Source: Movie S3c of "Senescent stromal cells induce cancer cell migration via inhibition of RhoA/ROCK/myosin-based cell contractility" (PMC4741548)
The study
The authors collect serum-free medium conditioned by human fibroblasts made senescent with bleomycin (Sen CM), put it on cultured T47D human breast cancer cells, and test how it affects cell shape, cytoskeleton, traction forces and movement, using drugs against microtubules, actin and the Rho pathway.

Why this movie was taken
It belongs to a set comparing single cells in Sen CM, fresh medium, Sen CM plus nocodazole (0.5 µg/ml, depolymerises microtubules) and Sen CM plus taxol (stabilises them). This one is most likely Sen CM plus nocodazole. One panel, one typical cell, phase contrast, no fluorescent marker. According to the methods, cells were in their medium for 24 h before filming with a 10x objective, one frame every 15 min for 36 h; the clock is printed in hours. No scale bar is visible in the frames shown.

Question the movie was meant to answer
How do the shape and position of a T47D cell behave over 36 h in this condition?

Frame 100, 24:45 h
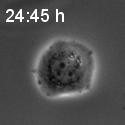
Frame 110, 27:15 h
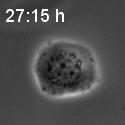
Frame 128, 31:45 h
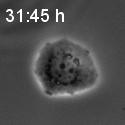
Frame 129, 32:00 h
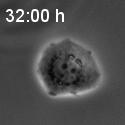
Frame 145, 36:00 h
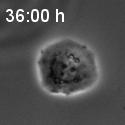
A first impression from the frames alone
Rim spots converge on one corner from both sides, as if it were a cortical sink. Between 27:45 and 36:00 the bottom-edge spot moves steadily toward the spot at the lower thick-side corner, and their separation falls from roughly two-thirds to about one-fifth of a cell diameter. The corner spot itself looks elongated from about 28:45, possibly because two spots seen there at 24:30-27:45 have merged. Over the last hours a separate upper thick-side spot also slides down toward this corner. The notes use the opposing directions to argue against one coherent flow. An alternative is that they fit flow into one sink, as contractile cortex gathers material at a pole. The cell would then carry a hidden cortical axis although its outline has no front. The upper lamella spot, which reverses direction, may lie outside that flow.

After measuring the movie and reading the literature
Two cell-edge spots approach, no proven sink
In one nearly motionless breast cancer cell, probably treated to dissolve its microtubules, two dark spots on the lower edge drew together over about eight hours, but the other edge spots do not show a shared flow into one corner.

One pair of rim spots converges in one cell. The claim that they mark a cortical sink needed a shared direction among rim spots, and that test came out against it. Live actin, myosin and adhesion imaging, and a second nocodazole cell, are not available.

What is seen. Between 27:45 and 36:00 the bottom spot approaches the lower-left corner spot: their distance falls from 45 to 11 px, about 0.74 to 0.18 of the cell diameter, with scatter near 1.3 px. Against the nucleolus the bottom spot moves about 26 px, so this is not drift. Most of it happens before 31:45; later the gap even widens for an hour, and the last value rests on one frame. The long corner spot is explained by two spots, apart at 24:30, lying side by side from about 28 h. The late slide of the upper-left spot is present, though a spot there seems to have moved the other way shortly before.

What fails. Across ten rim tracks, 12 of 20 three-hour windows point toward the bottom and 8 away; the best target is not the corner, and sign-flipped tracks do as well 23% of the time. Of 15 pairs of co-existing tracks, 9 close and 6 widen or stay flat. The bottom spot's own run has p=0.054 against random hourly directions, and it was picked after viewing. One lower-left spot did travel to a spot already at the corner, which favours the sink, so it is unproven and not excluded.

What may explain it. The corner spot sits at a curvature peak and the edge between the spots is almost straight. The lower-right edge advanced two to three hours before the spot moved fastest, in a single episode. Fixed cells in the paper have a rim of actin and vinculin spots, with nocodazole and in round cells without it. So anchored corners shifting along a contractile edge is the simplest mechanism, but it is inferred. Concavity of the arc does not help, since random arcs show it 75% of the time, and chance wandering is nearly as likely.

The Rho-activated cell has corners that keep their distance and vanish, and the fresh-medium cell shows no clear rim spots: no repeat in 0 of 2.

The paper does not report moving rim spots in the passages and figures examined. The nearest study opened shows contractility-driven adhesion sliding, centripetal and in minutes. What remains is a slow sideways approach of two spots in one cell.

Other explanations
(a) Independent wandering of rim spots, the converging pair picked afterwards: about 38%. For: sink p=0.23 and 12/20 against 8/20; gaps shrink in only 9 of 15 pairs; the run's own p is 0.054 before any correction for choosing the pair; reversals. Against: the 26 px displacement is large for this cell.
(b) Convergent cortical flow to one pole, as proposed: about 10%. For: one lower-left spot travelled down to a spot that already hovered near the corner, the bottom spot came from the other side, and the upper-left spot slides down late. Against: no significant common target, best target 160-170 deg instead of the corner at about 120-130 deg; the upper-right spot goes +1.4 then -1.3 deg/h; the upper-left spot apparently first moved away.
(c) Outline reshaping alone: about 5%. Against: 26 px relative to the nucleolus along an edge whose 60-90 deg radius changed by only about 1.4 px.
(d) Drift, rigid rotation or splice: about 2%. Against: nucleolus-relative motion and opposite directions of the two sides.

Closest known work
Nearest: PMC11217342 (opened in passages): contractility through GEF-H1/RhoA/ROCK makes single focal adhesions slide and come apart. Differs: centripetal sliding, minutes, triggered by microtubule targeting and withdrawal, abolished by nocodazole, HT1080 cells.
PMC4741548 (opened in passages): same experiment, fixed rim adhesions and actin ring; no spot dynamics.
PMC4714978 (opened in passages): contractile arcs fuse and pull on focal adhesions at their ends, U2OS; no sideways travel in passages read.
PMC6432717 (opened in passages): single epithelial cells on islands keep circumferential actin bundles and mostly do not break symmetry; no rim spots tracked in passages read.
PMC10482382 (opened in passages): adhesions at convex, actin cables at concave edges, MDCK colonies.
PMC3996625 (abstract only): myosin-driven cortical flow breaks symmetry in reconstituted cortices, the type of flow proposed here. PMC4272306 (abstract only): nocodazole enlarges adhesions through RhoA.
Left as new, if the spots are adhesions: sideways approach of two rim sites over about 8 h in one cell.

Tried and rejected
First perimeter kymograph: only three or four usable tracks, and the outline failed at 18.5-21 h in the upper right. First linking gave many deep cytoplasmic false tracks; only rim tracks of 3 h or more were kept for a check. Automatic left and early upper-left tracks in a check jumped to other structures and were replaced by frame-by-frame viewing. Concavity comparison with s009 and s016 dropped because their outlines were wrong in many frames. Concavity of the arc as evidence of tension dropped after its null gave 75%. My earlier argument that the corner spot is itself a traveller was narrowed: one of its two spots already hovered near the corner from about 24 h.

